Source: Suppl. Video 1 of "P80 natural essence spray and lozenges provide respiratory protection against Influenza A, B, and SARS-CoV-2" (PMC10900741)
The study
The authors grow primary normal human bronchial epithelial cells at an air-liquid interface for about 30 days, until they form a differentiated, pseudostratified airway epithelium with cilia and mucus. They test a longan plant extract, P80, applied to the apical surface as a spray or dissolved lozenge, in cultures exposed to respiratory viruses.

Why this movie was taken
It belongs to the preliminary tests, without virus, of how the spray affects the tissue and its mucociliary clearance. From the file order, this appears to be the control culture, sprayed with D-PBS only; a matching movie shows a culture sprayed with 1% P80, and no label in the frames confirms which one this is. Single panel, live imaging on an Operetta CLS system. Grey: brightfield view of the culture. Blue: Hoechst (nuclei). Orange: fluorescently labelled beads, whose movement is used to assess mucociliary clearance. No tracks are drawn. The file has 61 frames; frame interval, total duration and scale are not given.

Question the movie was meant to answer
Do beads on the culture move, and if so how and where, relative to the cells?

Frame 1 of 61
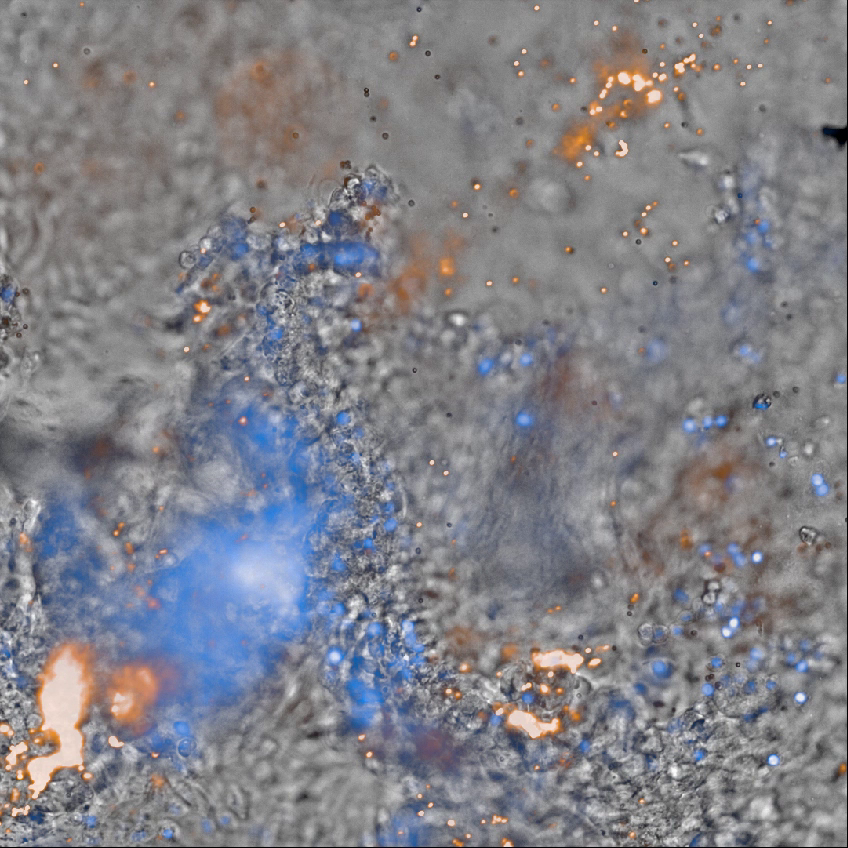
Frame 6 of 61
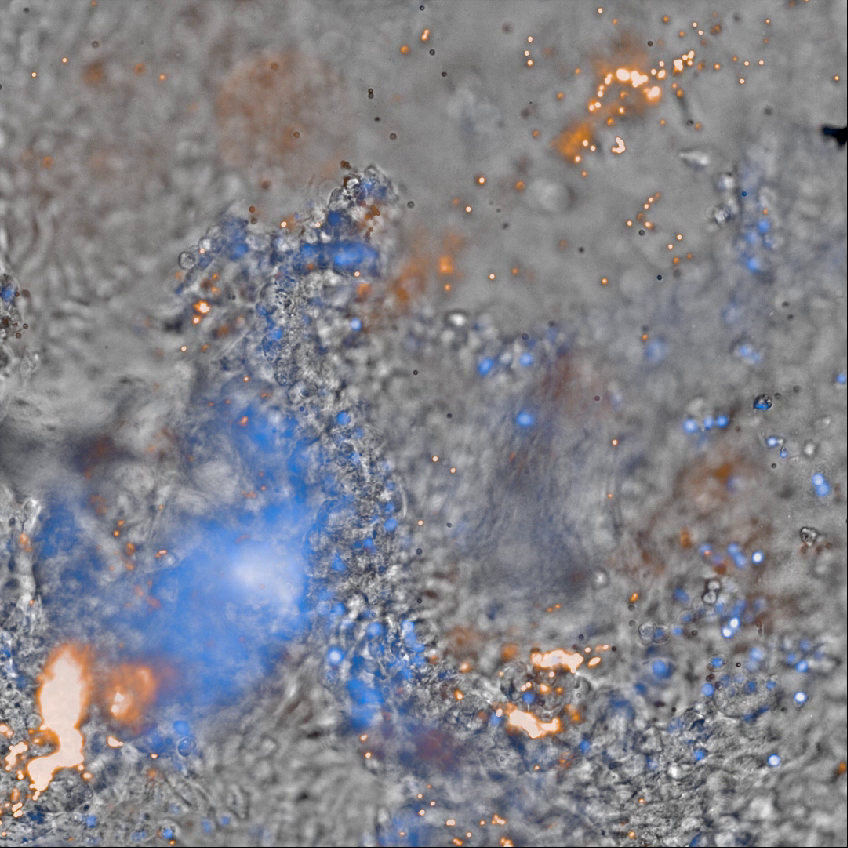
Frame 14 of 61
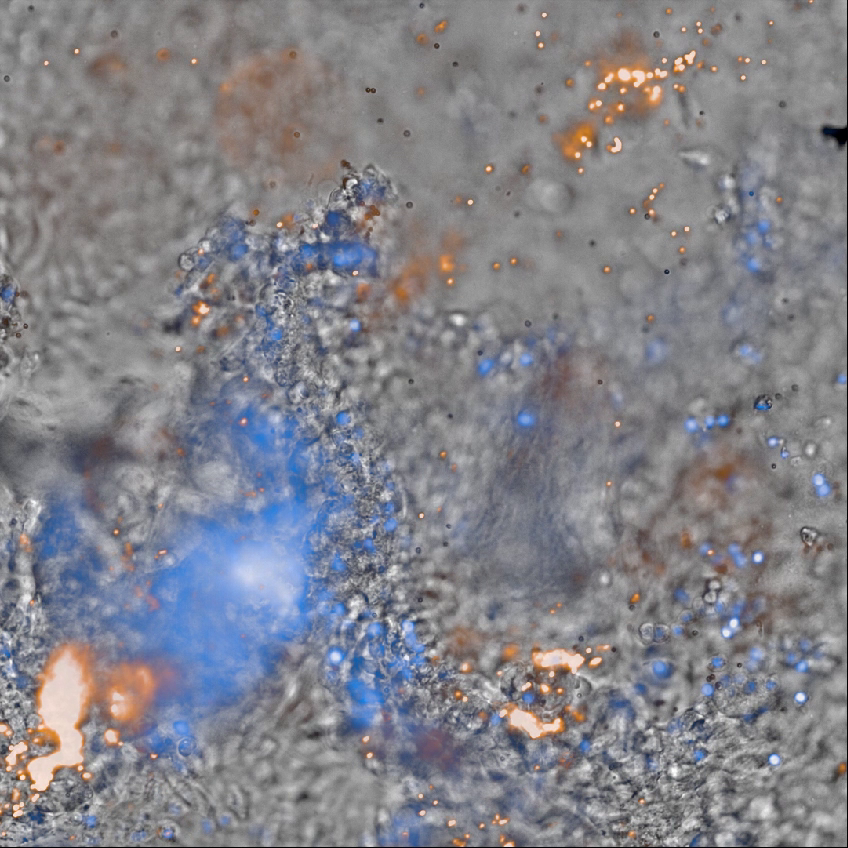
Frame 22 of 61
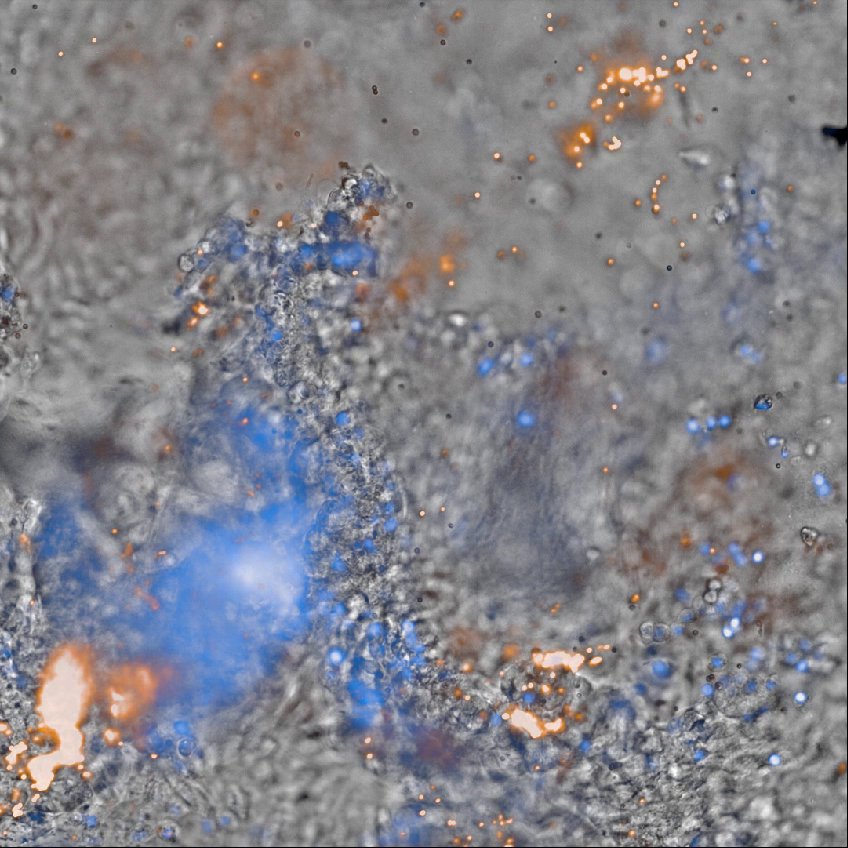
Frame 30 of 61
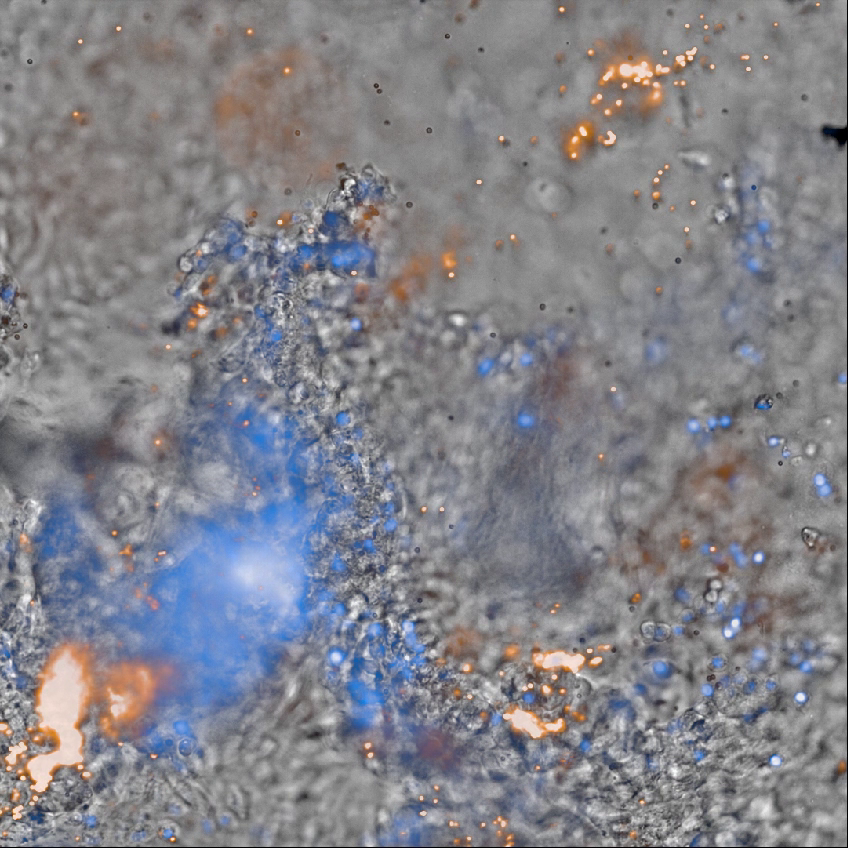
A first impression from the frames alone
The upper bead clump lies where streams converge, so it may mark a local sink in the flow. Seen: beads and one fast dark particle beyond the ridge tip travel toward the clump side. Beads over the smooth area rise toward it from below. Two smooth-area beads on neighbouring paths close their lateral gap and meet by about frame 43 to 46, mostly because the trailing bead moves sideways. Over the same period the clump tightens. Established: horizontal convergence in a thin, incompressible liquid must be balanced by vertical flow or by thickening of the layer. Inference: the clump could be a collection point set by opposed ciliary patches, with downwelling or upwelling beneath it, and not only a contracting mucus strand. That would explain why beads collect there and are not cleared. The notes treat the tightening and the converging streams separately.

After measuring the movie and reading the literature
Bead clump looks snagged, not a flow sink
In one field of a cultured airway surface, beads drift toward and past a nearly stationary bead clump; only 1 of 54 approaching tracks was seen to reach it and stop, so a snagged clump in a passing current fits better than a local sink, although 40 of the 54 had an outcome the movie does not show.

Tests that would settle the sink claim, z-stacks and cilia labels, do not exist for this movie. What can be tested is whether moving beads converge on the clump, and whether they stay.

The raw motion is real. With drift of 0.15 px or less, beads below and left of the upper clump move up and right with a component toward it (32, 12 and 39 tracks in three regions), and the two smooth-area beads meet near frame 46, though about 190 px from the clump. The streams are not opposed: headings span -5 to 109 degrees, and beads right of the clump move away.

Beads are not seen to collect. Of 54 tracks heading toward the clump, 1 came within 8 px and ended slow, 6 came that close and kept moving, 7 left the frame and 40 had no visible outcome. Flow through a ring around the clump balances (-0.02 px/frame, some sectors sparse).

The divergence map looked at first like support. Its strongest minimum is about 100 px upstream, with positive values at the clump. A null with no fluid convergence, uniform flow plus stuck beads, gives almost the same numbers (-6.9 against -7.9, +2.8 against +2.7). So that pattern reflects a stationary clump in a current. The 32 strand beads indeed drift at only 0.14 px/frame.

One measurement goes against this. Moving beads alone still converge weakly, -4.6 [-7.2, -1.8] within 130 px, and -3.2 at the clump window. It is mostly lateral narrowing, has no peak at the clump, and is several times weaker than the visible meeting of streams in the P80 culture. It leaves a weak sink possible, at about 10%.

Suppl. Video 2 shows the same field and time at another focus. Two tracks overlie the clump outline there. One leaves to the upper right; I did not follow the other out continuously. The clump's tightening is clear only in the lower lobe (11 tracks) and looks internal.

Seen: a slow clump, passing beads, weak convergence. Untested: what the clump is made of, what holds it, and vertical flow. The paper reports only bead speed; its one plot could not be opened. Locally directed bead transport is known (PMC5799192) and tethered, slowed strands have been modelled (PMC10661087). This is one field of one culture, and an ordinary reading fits it best.

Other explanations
1. True local sink with vertical flow: about 10%. For: weak convergence in moving beads (-4.6 within 130 px); inward components below and left. Against: ring flux about zero, outflow on the far side, 1 of 54 approaching tracks seen to stop at the clump, no peak at the clump in the moving-bead map. Vertical flow untested.
2. Narrowing of a passing current as the main cause of the residual convergence: about 10% as the whole account, and part of the best explanation. For: xx -5.8 [-8.0, -3.1], yy +1.2 [0.2, 2.4]. Against: by itself does not explain a stationary clump.
3. Depth mixing: orange and dark beads sit at different focal depths and may differ in speed, so a two-dimensional fit can invent divergence; about 5% as the whole account. Against: orange moving beads alone give -6.0 within 130 px.
4. Drift, splicing or focus: rejected; drift 0.15 px or less.

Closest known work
Nearest opened: PMC5799192 (passages): human bronchial cultures, beads and mucus move in swirls or linear flows set by local cilia order, with dead cells and fragments embedded in mucus. Same: patchy, locally directed bead transport. Differs: no sink or snagged clump in the passages read. PMC10661087 (passages): modelled mucus strands slowed relative to flow by threads from goblet cells; same idea of a tethered, slowed aggregate; differs as a simulation of gland strands. PMC7242329 (passages): swirl model with two-dimensional incompressible flow, which has no in-plane sinks. PMC4975472 and PMC12779159: seen in search only. Left as new: only this example, plus a weak unexplained convergence near the clump.

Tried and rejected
All-bead divergence maps as evidence for a sink: a uniform flow with stuck beads gives nearly the same values. My earlier claim that moving beads show no convergence near the clump: rejected, several moving-only windows are negative. Arrivals in a hand-drawn outline: 3 short hops in, 3 out. Suppl. Video 2 as an independent repeat: same field and time (bead-image correlation 0.228 at lag 0 against 0.13-0.15 at lags of 20). Total signal as evidence of collection: it falls slightly. P80 movie as detection control: opposed streams near x 500-560 give -33 to -38, with no dense clump there.

